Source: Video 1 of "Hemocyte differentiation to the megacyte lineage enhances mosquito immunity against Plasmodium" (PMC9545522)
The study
The authors examine the hemocytes of adult female Anopheles gambiae mosquitoes, including granulocytes and a larger granulocyte type called megacytes, and test how Toll signalling (raised by silencing its suppressor Cactus) affects these cells and the response to bacteria and Plasmodium.

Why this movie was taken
It is part of a basic description of live granulocytes placed on glass, with companion movies giving a side view and showing megacytes. It is a single-panel top view (XY) of one regular granulocyte perfused from a female. Red is Vybrant CM-DiI, a lipophilic dye injected into the mosquito before perfusion, which accumulates on intracellular vesicles (the caption calls it microvesicle staining). Green is CellMask, a plasma membrane dye added after perfusion. Confocal imaging, 5 min intervals for 1 h; the printed clock runs from 00:00:00 to 01:00:00. Many file frames are repeats. Scale bar 10 µm. The caption does not say whether the female received any dsRNA, and the smaller green objects are not identified.

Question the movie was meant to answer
How do the outline of a regular granulocyte and its red and green labels behave over time on a glass surface?

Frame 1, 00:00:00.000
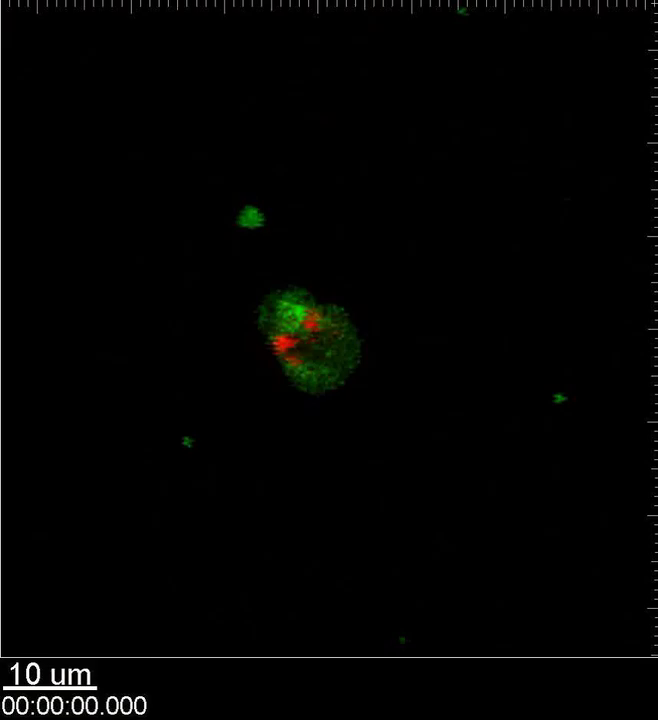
This granulocyte is a phagocytic blood cell that, in the living mosquito, circulates in the hemolymph or clings to tissues, engulfing microbes (PMC3660217) and, according to other work, releasing microvesicles that help direct complement-like attack on Plasmodium (PMC10799387). Glass offers it a foreign surface, and insect granulocytes generally respond to one by adhering and flattening, using actin-driven protrusion and integrin-type attachment. The movie tests how far this regular granulocyte does so in an hour, and whether its membrane and vesicle pools rearrange as it does.

At time zero the cell is compact, roughly 13 µm along its longest axis, with a smooth rim and no filopodia or broad lamella. The companion side view, whose DiI pattern matches this same cell, shows a single dome about 6–7 µm tall on a broad base, so it has already settled and partly spread. It has two lobes, and CellMask is strongest within the smaller one, perhaps where membrane is folded or piled up; the single dome makes a second, overlapping cell unlikely. The DiI-loaded vesicles, labelled before the cell left the mosquito, sit in a few clusters near the junction of the lobes rather than throughout the cytoplasm. Beside them lies a CellMask-poor zone, possibly the nucleus, though no nuclear dye confirms this. This top view appears to sum the cell's whole depth, so overlapping signals need not lie at one height. The separate CellMask-positive bodies, about 1–3 µm across, lack visible DiI and could be cell fragments, shed membrane or dye aggregates.

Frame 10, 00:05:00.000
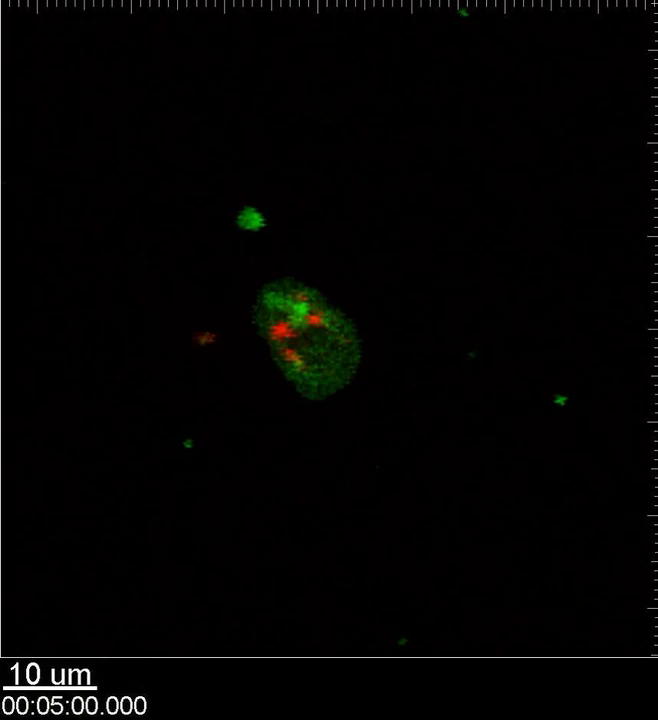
The granulocyte is spreading: within five minutes the notch between its lobes has almost filled, leaving one oval about 1 µm longer and about 12% larger in footprint than before. The nearby CellMask bodies barely moved, so this is a change in the cell itself. Cortical actin pushing membrane outward and new adhesions to the glass probably drive it. Settling from the medium is a weaker explanation, because the companion side view shows the same cell already seated as a broad dome at time zero. The merged outline also makes a second, overlapping cell less likely.

Inside, the DiI vesicles have regrouped into several more separate clusters, still bordering the CellMask-poor zone, as if carried along by the reshaping cytoplasm or moved on microtubules. The strong CellMask patch has become patchier, which would fit folded membrane being drawn out to supply the spreading edge.

A DiI-positive body with some CellMask signal, about 2 µm across, now lies roughly 4 µm from the cell's edge. It could be shed material, but its release was not seen and it may have drifted in.

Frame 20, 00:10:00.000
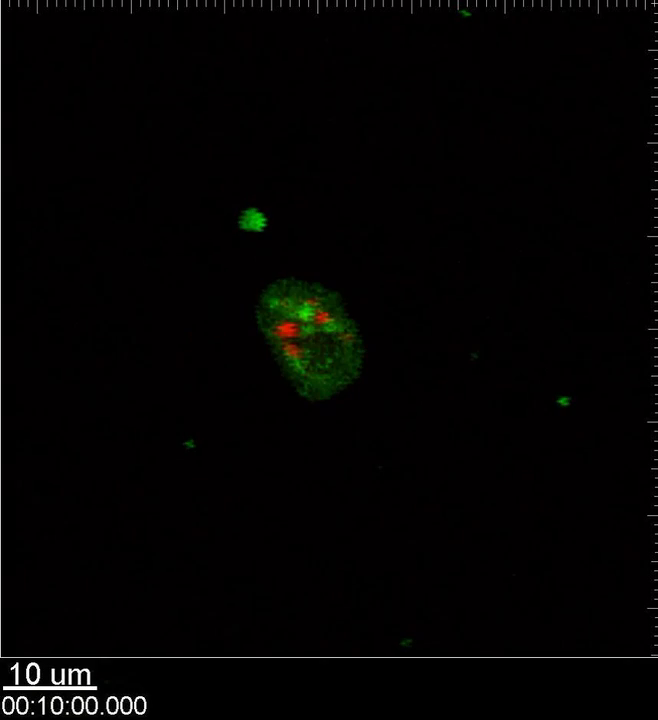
The granulocyte's spreading has slowed but is still reshaping it: its footprint grows about 5%, against 12% in the first five minutes. Its long axis stays near 14 µm, and the main advance, just over 1 µm, is on the flank away from the DiI clusters, where the last of the dent between the two lobes fills out. With no filopodia or thin lamella visible, the cell probably rounds out its rim through cortical tension and early adhesions rather than by strong protrusion at a leading edge.

The interior is still reorganising. The brightest CellMask patch has broken further into small foci, consistent with membrane unfolding or being internalised by endocytosis. The CellMask-poor zone is now rounder and partly outlined by CellMask, strengthening the case for a nucleus, though a large vacuole remains possible. The main DiI clusters stay in place beside it, with the two along one flank still about 2.6 µm apart, while faint new DiI spots appear in the lobe-derived end and near the opposite flank. So most of the vesicle pool holds its position and only minor spots come and go.

The external DiI body is gone, suggesting it was loosely attached and drifted away; nothing shows the granulocyte engulfing it.

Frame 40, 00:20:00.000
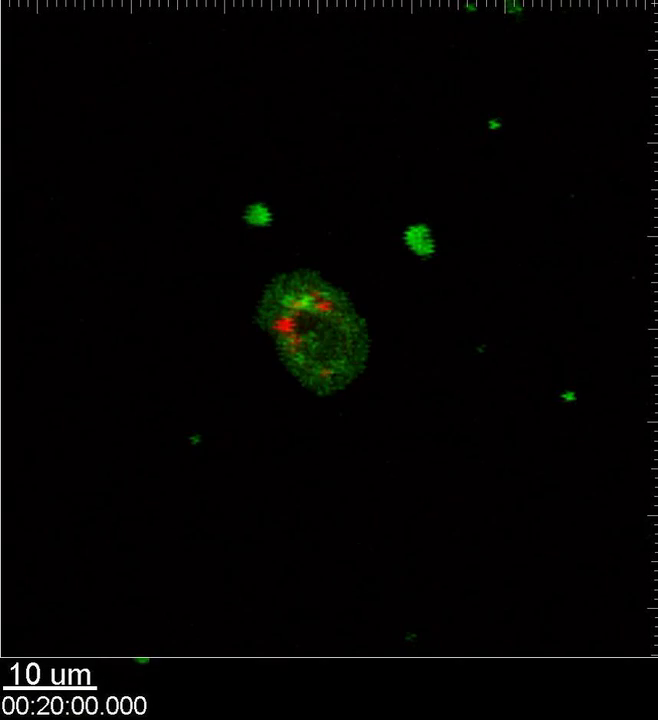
The granulocyte is still spreading, slowly and unevenly. Its footprint has grown about 7% in ten minutes, almost all of it by 15 min, and after allowing for the drift it shares with the debris, the end formed from the original smaller lobe has advanced furthest, by up to about 0.9 µm. The companion side view shows no measurable loss of height, within its steps of roughly 1 µm, so the cell widens without clearly flattening. It still has no filopodia or broad lamella, consistent with limited protrusion against cortical tension.

Its vesicle pool is also changing. A DiI streak appeared by 15 min on the far side of the CellMask-poor zone and remains as a small spot, while a faint spot on one flank was lost and the lower cluster dimmed. Vesicles may be moving around a nucleus along microtubules, or small clusters may be dispersing while others gather. The CellMask foci in the lobe-derived end have redistributed into a band partly overlapping DiI. Endocytosed surface membrane may be reaching these vesicles, though overlap in a view that sums depth cannot show contact or fusion.

A CellMask-positive, DiI-negative body of 3–4 µm arrived after 15 min, well clear of the cell. Others appeared elsewhere at the same time, so settling from the medium is likelier than shedding by this granulocyte.

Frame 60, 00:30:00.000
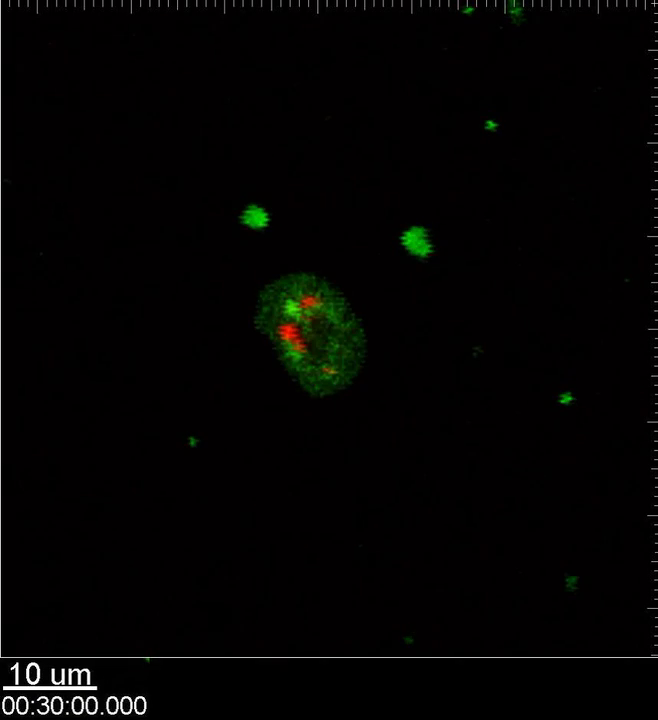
The granulocyte has essentially stopped spreading: once the drift it shares with the debris is removed, its outline changes by only about 0.2 µm on average in ten minutes, and its footprint shrinks slightly if at all. It remains a smooth oval without filopodia or a lamella, so cortical tension and adhesion to the glass are probably near balance.

Its vesicles keep moving inside this stable outline. The DiI cluster on one flank has shifted nearly 1 µm and joined the fainter spot beside it into an elongated group, while the cluster in the broader end has moved about 1.5 µm toward that flank. The small spot at the narrower end persists. With the rim nearly still, local vesicle transport, perhaps along microtubules, is likelier than passive carriage by spreading.

The CellMask band has contracted into a compact focus between the two main DiI clusters, with less overlap, while separate CellMask foci have strengthened along the DiI-bearing flank. The reduced overlap weakens the earlier suggestion that internalised surface membrane was reaching the DiI vesicles; the two pools may be neighbours that stay largely separate.

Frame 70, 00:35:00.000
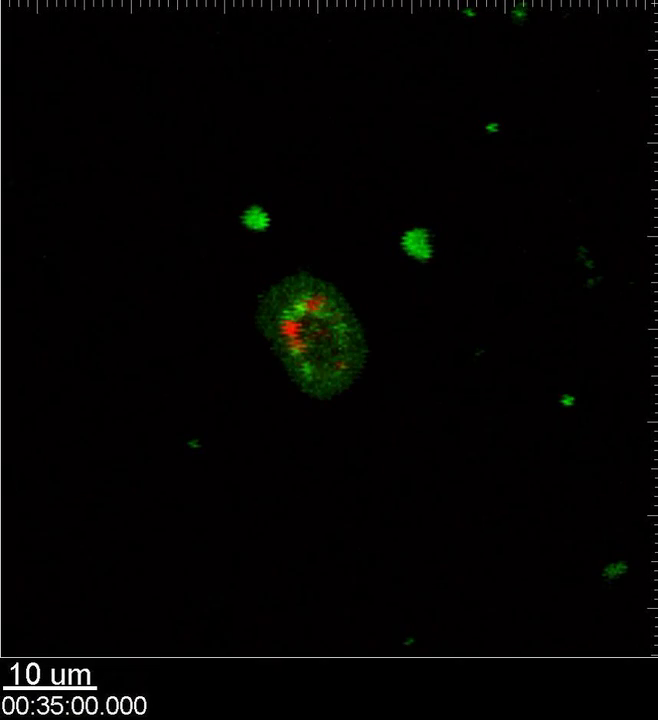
The granulocyte holds its shape while its membrane compartments keep rearranging around the CellMask-poor zone. Apart from the drift it shares with the attached debris, its outline changes by no more than a few tenths of a micrometre over most of the rim, and it still sends out no filopodia or lamella, so spreading remains stalled.

Inside, the compact CellMask focus has stretched into an arc between the two main DiI clusters, and other foci stand out along the opposite side and toward the narrower end. The contraction seen at 30 min was therefore temporary. These foci could be endosomes moving around the nucleus, which would also explain the clearer dark centre.

The main DiI clusters shift by only about 0.5–0.8 µm, but the small spot near the narrower end moves roughly 1.4 µm toward the far flank. Such unequal movements fit independent vesicle transport better than whole-cell movement. Faint DiI specks now overlie the dark zone, perhaps vesicles above or below a nucleus.

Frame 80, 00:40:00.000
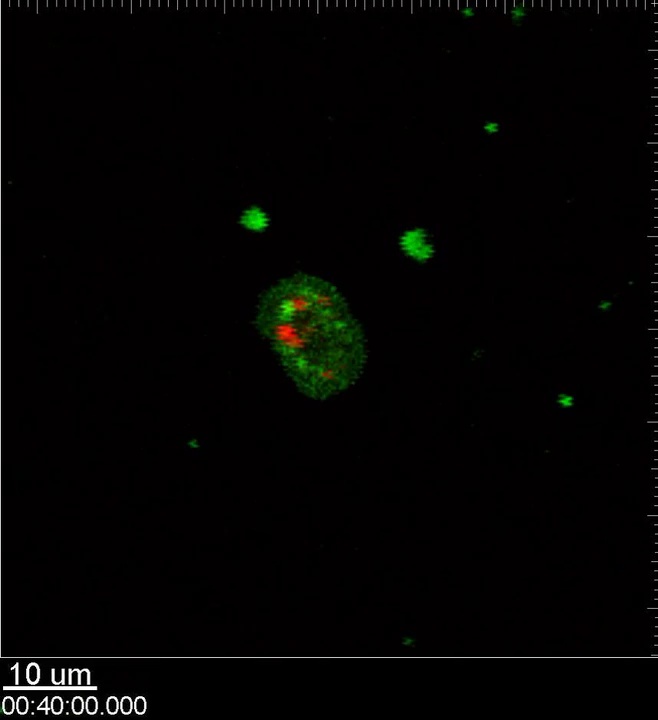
The granulocyte stays stalled at its rim while its vesicle pools keep regrouping inside. After the drift it shares with the attached debris, the outline shifts by about 0.2 µm on average and nowhere by more than about 0.4 µm, still without filopodia or a lamella.

The DiI cluster at the broader end now appears as two, roughly 2.5–3 µm apart on either side of its old position. The larger flank cluster moves by about 0.5 µm, and the small spot goes about 1.7 µm back toward the narrower end, largely undoing its last displacement. Reversals and splitting fit short, back-and-forth motor transport or vesicles jostling around a nucleus better than steady delivery to the rim, though five-minute sampling could join different vesicles into one apparent path.

The CellMask arc has condensed again into a focus beside one DiI cluster, while on the opposite side CellMask has gathered into brighter, separate foci that no longer bound the dark zone sharply. So the clear ring at 35 min was transient, which does not by itself argue against a nucleus. A faint DiI speck over the zone lies about 2 µm higher than the main clusters in the companion side view, as it would if it sat above a nucleus or other large compartment.

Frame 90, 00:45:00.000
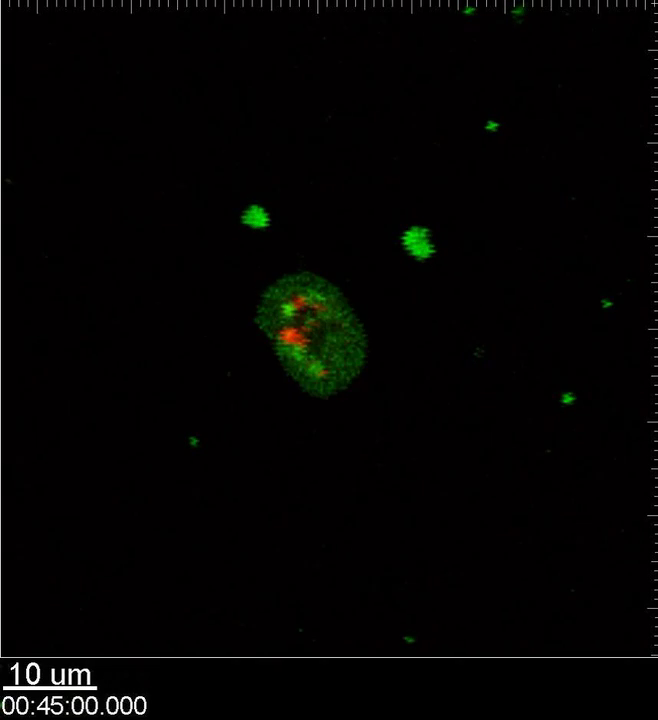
The granulocyte keeps sorting its vesicles within an outline that stays fixed to within a few tenths of a micrometre after drift, with still no filopodia or lamella. CellMask-bright membrane is now concentrated on the flank that holds the largest DiI cluster, where bright foci cover about twice as much area as five minutes earlier. Foci on the opposite side have faded into an even, fine-grained signal, while others form a loose chain from that cluster toward the narrower end. This could be endosomes gathering on one side of a nucleus, perhaps near a microtubule-organising centre.

The small DiI spot has moved only about 0.6 µm toward this flank and now abuts a CellMask focus, so the focus has come to the spot as much as the spot to it. The large cluster also moved about 0.6 µm but overlaps CellMask more. This partly revives the endocytic-mixing idea that weakened at 30 min, but separate vesicles lying at different heights, or crowded below the resolution limit, would look the same. The recently split clusters at the broader end have drawn about 1 µm closer, again without outward delivery.

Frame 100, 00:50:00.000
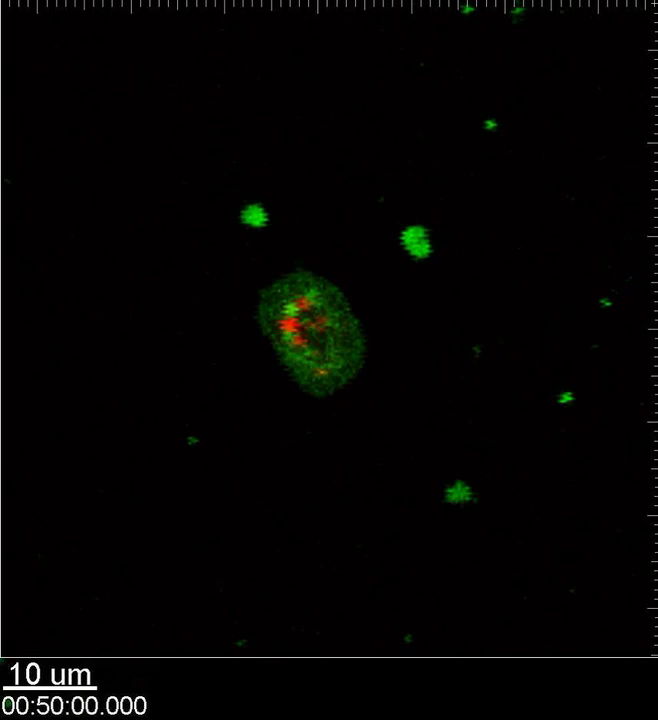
The granulocyte's vesicle pool is regrouping again while its footprint hardly changes. The outline shifts by about 0.2 µm on average after drift, and the flank beside the vesicles draws in locally by up to 0.5 µm, a small change that may be slight cortical relaxation or ordinary rim fluctuation. The cell still sends out no filopodia or lamella.

The largest DiI cluster now appears as two groups about 2 µm apart, the brighter one displaced about 1 µm toward the broader end. Another DiI patch has left that end, while faint ones now overlie the CellMask-poor zone. The small spot near the narrower end barely moved. Such uneven movement again favours local transport or jostling of clustered vesicles.

The chain of CellMask foci has dimmed and thinned but has not gone, so CellMask-bright membrane still favours this flank. CellMask now lies between the separated DiI groups and still overlaps DiI about as much as at 45 min, so the new arrangement neither supports nor weakens mixing of the two pools. A new DiI-negative CellMask body, about 3 µm across, lies far from the cell and probably settled from the medium.

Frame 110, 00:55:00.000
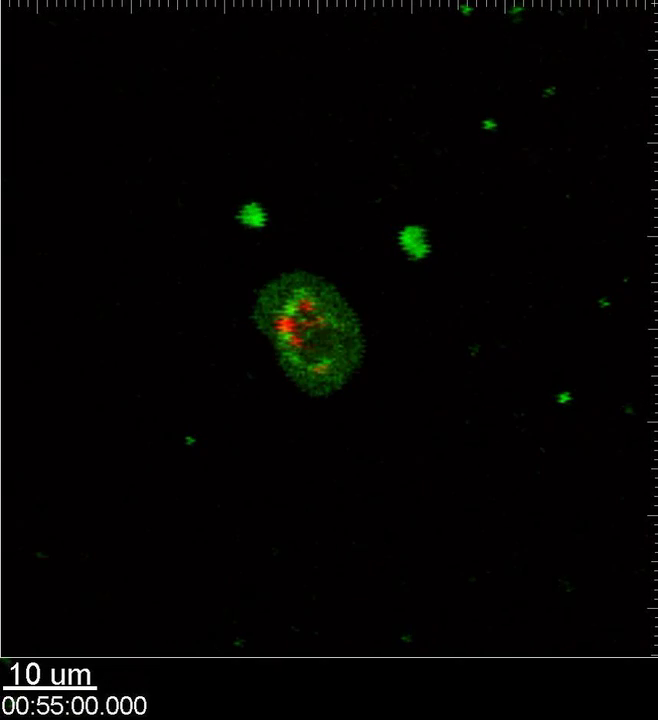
The granulocyte keeps the vesicle layout it reached five minutes earlier, so its interior is comparatively quiet for once. The two DiI groups on the flank hold position, the one nearest the broader end moves about 0.7 µm, and the faint DiI specks over the CellMask-poor zone persist and brighten. In the companion side view, DiI there sits about 1–2 µm higher than the main clusters, which fits vesicles passing over a large central compartment. The outline again changes by only about 0.2 µm on average, apart from a slightly deeper dent on the vesicle-bearing flank, and the cell still extends no filopodia or lamella.

CellMask is somewhat brighter across the cell, and its foci again stand out along the flank toward the narrower end. The CellMask-poor zone is a clear rounded area, about 4 µm wide, with foci along much of its border. A structure that keeps reappearing in the same part of the cell supports a nucleus, though a large vacuole remains possible.

The small DiI spot has broadened beside a CellMask focus, and CellMask overlaps DiI more than at any earlier time point. Some of that comes from the brighter CellMask signal, and in a view that sums depth it shows proximity rather than fusion.

The distant CellMask body seen at 50 min is gone, so it had not attached firmly.

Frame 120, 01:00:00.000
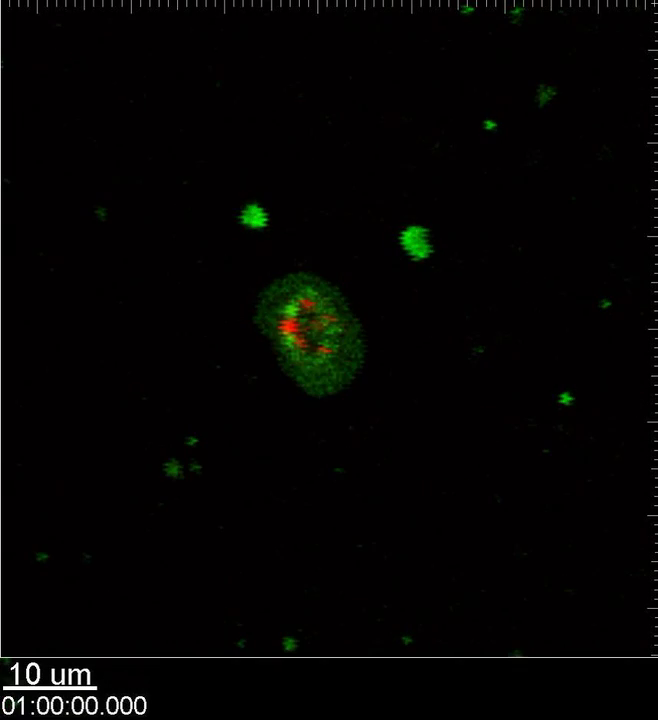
The granulocyte ends the hour with its footprint stalled and its inner membranes still shifting. Apart from the small drift it shares with the debris, its outline changes by only about 0.2 µm on average, without filopodia or a lamella.

The flank DiI clusters hold position, but the small spot near the narrower end has moved roughly 2 µm inward, leaving its CellMask focus, and the DiI specks over the CellMask-poor zone have shifted about 1 µm toward the far flank. This could be motor transport, or small clusters dispersing while others gather; either way, it gives no support for fusion.

The CellMask chain on the flank toward the narrower end has largely faded, and foci now crowd the far side of the clear zone instead, leaving a smaller dark area against the DiI clusters. The zone's apparent edges are therefore less fixed than they looked at 55 min. That weakens the case for a nucleus only slightly, because membranes above or below one would appear inside it in a view that sums depth.

Several faint CellMask bodies appeared far apart at once, so they probably settled from the medium. Overall, this cell spread modestly early, then kept its vesicles mobile but held around the clear zone and along one flank, with no release seen.

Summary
This granulocyte meets glass as a foreign surface, attaches and spreads modestly. At time zero it had two lobes, with strong CellMask signal in the smaller one. By 5 min the notch between the lobes had almost filled and its footprint had grown about 12%; by 15–20 min the cell was a smooth oval about 14 µm long, roughly a quarter larger than at the start. Actin-driven protrusion and adhesion probably caused this. From 20 to 60 min the footprint stayed within a few percent, and no filopodia or lamella were seen in this view. Cortical tension and adhesion were probably balanced. The companion side view of the same cell shows a dome staying about 6–7 µm tall, so it widened without measurable flattening.

Inside, the DiI vesicles, labelled in the mosquito, split, regrouped and reversed over about 0.5–2 µm, yet stayed around a CellMask-poor zone, possibly the nucleus. The initial CellMask patch broke into foci that formed arcs (35 min), condensed (40 min), gathered on the vesicle-bearing flank (45–55 min) and faded there by 60 min, perhaps as endosomes. No vesicle release or engulfment was seen.

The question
The outline spreads by about a quarter in area, nearly half of it in the first 5 min and almost all by 15–20 min, then stays smooth and nearly stationary; comparing 0, 5, 20 and 60 min shows this. The companion megacyte more than doubles its area over about 30 min, so this granulocyte's spreading is limited. DiI remains in discrete clusters around the clear zone and along one flank that rearrange without moving steadily to the rim (20, 35, 50 and 60 min). CellMask labels the whole footprint with fine grain rather than a sharp rim, while brighter internal foci redistribute beside the DiI (0, 35, 60 min).

The movie answers clearly for this cell's footprint, but only partly for its labels. Five-minute sampling cannot follow individual vesicles, and a top view that sums depth cannot separate internal membrane from upper or lower surface. A thin line beside the cell in the side view at 55–60 min has no clear counterpart here, so a very faint skirt cannot be ruled out. One cell of unstated dsRNA treatment cannot define regular granulocytes.

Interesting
1. The lobed cell smoothed within 5 min, its bright CellMask patch fragmented over the next 10 min or so, and the end that held the patch widened most. It may draw on folded membrane to spread. The shape change is clear; the reserve is a guess. Fast z-stacks with an actin reporter, with and without latrunculin, would test whether area is unfolded and whether actin is needed.

2. CellMask foci repeatedly lay beside DiI clusters with partial overlap, but CellMask over the DiI clusters rose from slightly below the cell's typical level in the first 20 min to slightly above it after 45 min. Fresh endosomes and older, DiI-loaded vesicles may start as separate pools and slowly come together. I have low confidence, since vesicles at different heights also overlap here. Pulse-labelled dextran, early and late endosome markers and super-resolution imaging would test this.

3. DiI clusters favoured one flank of the CellMask-poor zone for the hour despite local reversals. Vesicles may be held near a microtubule-organising centre beside the nucleus. I am fairly sure of the bias, but unsure of its cause, because the zone's edges varied. A nuclear dye, a tubulin label and nocodazole, imaged every few seconds, would separate tethering from passive crowding.

